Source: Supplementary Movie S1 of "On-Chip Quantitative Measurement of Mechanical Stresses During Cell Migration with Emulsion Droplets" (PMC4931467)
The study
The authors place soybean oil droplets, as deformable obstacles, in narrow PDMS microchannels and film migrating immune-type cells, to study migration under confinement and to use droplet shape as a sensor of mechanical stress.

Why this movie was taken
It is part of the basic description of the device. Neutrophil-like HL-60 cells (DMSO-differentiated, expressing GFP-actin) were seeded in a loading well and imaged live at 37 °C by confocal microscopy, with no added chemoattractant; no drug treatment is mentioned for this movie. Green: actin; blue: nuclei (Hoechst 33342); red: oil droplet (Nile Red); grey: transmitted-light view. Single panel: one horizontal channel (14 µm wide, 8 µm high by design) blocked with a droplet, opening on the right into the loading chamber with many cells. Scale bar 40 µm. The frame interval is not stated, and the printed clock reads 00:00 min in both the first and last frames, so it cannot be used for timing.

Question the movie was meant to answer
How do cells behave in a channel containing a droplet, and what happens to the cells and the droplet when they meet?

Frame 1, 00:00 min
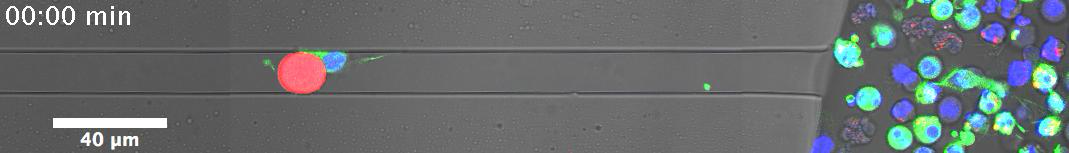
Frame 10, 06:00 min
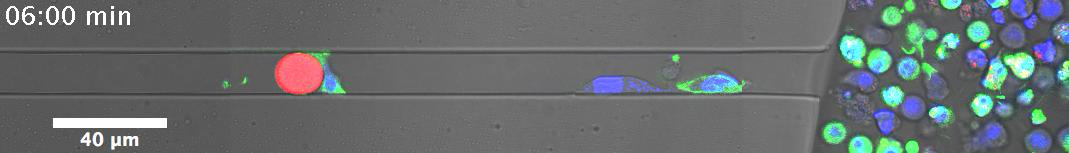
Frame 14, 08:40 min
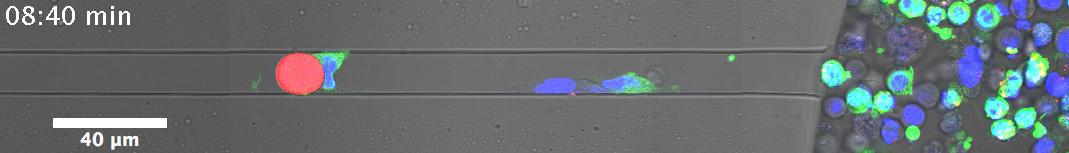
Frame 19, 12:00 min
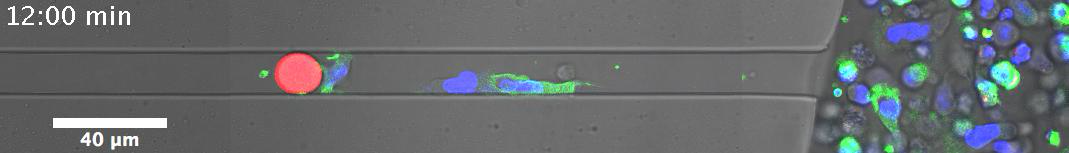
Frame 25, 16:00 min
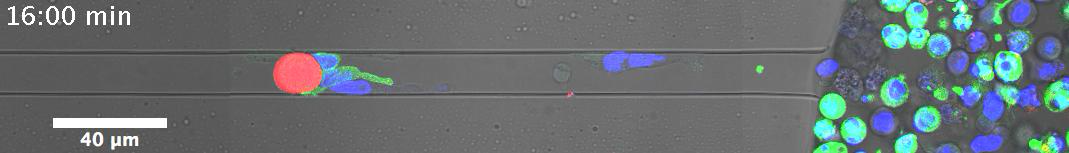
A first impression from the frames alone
GFP-dim cells pass the droplet and stay past; GFP-actin-bright cells stay blocked or come back. Seen: three dim cells (nuclei past by about frame 32, by frame 53 and by frame 74) do not return. Of two bright cells, one passes slowly and returns by frame 56, and the other never passes. Both bright cells are still behind the droplet at the end. Inference: GFP-actin overexpression may stiffen the cortex or disturb polarity, or brightness may mark a different differentiation or nuclear state. If so, the reporter biases the migration and stress readout. Only five cells were followed, and some identities are uncertain.

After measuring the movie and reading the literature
Glowing cells stuck at droplet: small-sample pattern
In one movie three of three cells without visible actin label pass an oil droplet while two of two brightly labelled cells end up behind it, but in the paper's one comparable movie two of three labelled cells cross a large droplet and an unlabelled cell crosses back, so label brightness does not decide who passes.

The test that matters came out against the claim: the split seen in Movie S1 does not hold in Movie S2, the only other movie with the same reporter. Tests of cause (many independent encounters scored by GFP, stiffness, differentiation) cannot be run from these data.

In Movie S1 the first reader's description is fair. Three of three cells with no visible GFP-actin squeeze past the droplet; two of two bright cells are behind it at the end. Perinuclear green is near background in isolated dim cells and about tenfold higher in bright ones, with similar Hoechst. One bright nucleus goes through the upper gap around frames 33-41 and slips back at 53-56; green stays in the gap throughout, so that cell probably never fully let go. Which bright cell did this is uncertain, because they overlap at frames 25-33.

The limits are clear. Five cells give p = 0.10 for final side and 0.40 for nuclear passage. The first dim cell leaves the field, the second needed about ten minutes and may be two cells, and a sixth dim cell turns round before reaching the droplet.

In S2, two of three followed green cells pass the large droplet; one is about as bright as the third, which stays blocked. A dim nucleus crosses back over that droplet at frames 35-37, and another dim cell passes the small droplet and returns. Figure 4 shows a green-outlined cell crossing. Some S2 events fit the reader's pattern: a bright cell comes back past the small droplet at 28-31, a dim cell crosses the large one forward at about 25-28, and a faintly green cell approaches the large droplet from beyond at 48-50. These identities are by eye and several merged cells were not scored.

The best reading is ordinary back-and-forth migration and queueing, sorted by chance. The paper itself says cells move forward and backward and that controls are evenly split across droplets; oscillation and reversal are known in differentiated HL-60 cells. The passages read do not relate passage to GFP.

A weak bias is not excluded. Actin-GFP stiffens mesenchymal stem cells, and in Figure 3A about eight of eight green channel cells lie before the first droplet, though about seven share one channel. That GFP-actin stiffens these HL-60 cells or biases the stress readout is untested here. Scoring GFP in the original 68-channel mosaics would be a cheap test.

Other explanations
1. GFP-actin overexpression hinders passage by stiffening the cortex (about 12%). For: actin-GFP raises the modulus of hMSCs (PMC4769141), and the S1 pattern. Against: 2 of 3 followed green cells pass in S2 and one passes in Figure 4. Stiffness was not measured.

2. Brightness marks a different differentiation or nuclear state (about 10%). For: the blocked bright cell in S2 is round and immobile with a multi-part nucleus; most scored chamber nuclei near the mouth in S1 are bright while many entrants are dim. Against: no marker; a dim round S2 cell also stays put; a bright S2 cell crosses.

3. Crowding, cell contact or hydraulic history as the only cause (about 6%). For: the S1 bright cells overlap. Against: dim D1 and D3 cross in the same crowd. Not tested.

4. Display or focus artefact (under 2%). The roughly tenfold dim/bright gap is stable for tens of frames.

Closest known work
PMC4769141 (opened, passages), the nearest: actin-GFP increases the equilibrium modulus of mesenchymal stem cells in micropipette aspiration, LifeAct-GFP does not; it cites earlier reports of actin-GFP influencing migration. Same: the proposed reporter effect. Differs: other cell type, no obstacle, no scoring of passage. What would be left as new is only the passage-versus-brightness link in HL-60 cells, which S2 does not support.

PMC7804120 (opened, passages): DMSO-differentiated HL-60 cells in tapered channels show persistent, arrest, oscillation and reverse patterns. Same: mixed passing and turning back. Differs: chemoattractant, rigid taper, no GFP-actin comparison.

PMC8595366 (not opened, search opening only): HL-60 reorientation in straight channels depends on polarity strength; nothing on GFP level in the opening.

PMC6397297 (not opened, search opening only): dose-dependent Lifeact artefacts.

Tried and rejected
First crops cut off the top of the channel and were replaced. Nuclear segmentation merges touching cells at the droplet, so contact-phase identities were checked by eye. A top-gap green/blue strip timed the bright nucleus's passage and return. Chamber nuclei by green level (12-22 bright of 21-33 per frame) were not used as an entry-bias test: dead cells and focus confound it. S3 was opened and rejected as a test. S2 large-droplet cells arriving at frames 17-22 merged and were not scored, so the S2 counts are incomplete. No pooled statistic was computed because encounters are not independent and scoring was by eye.

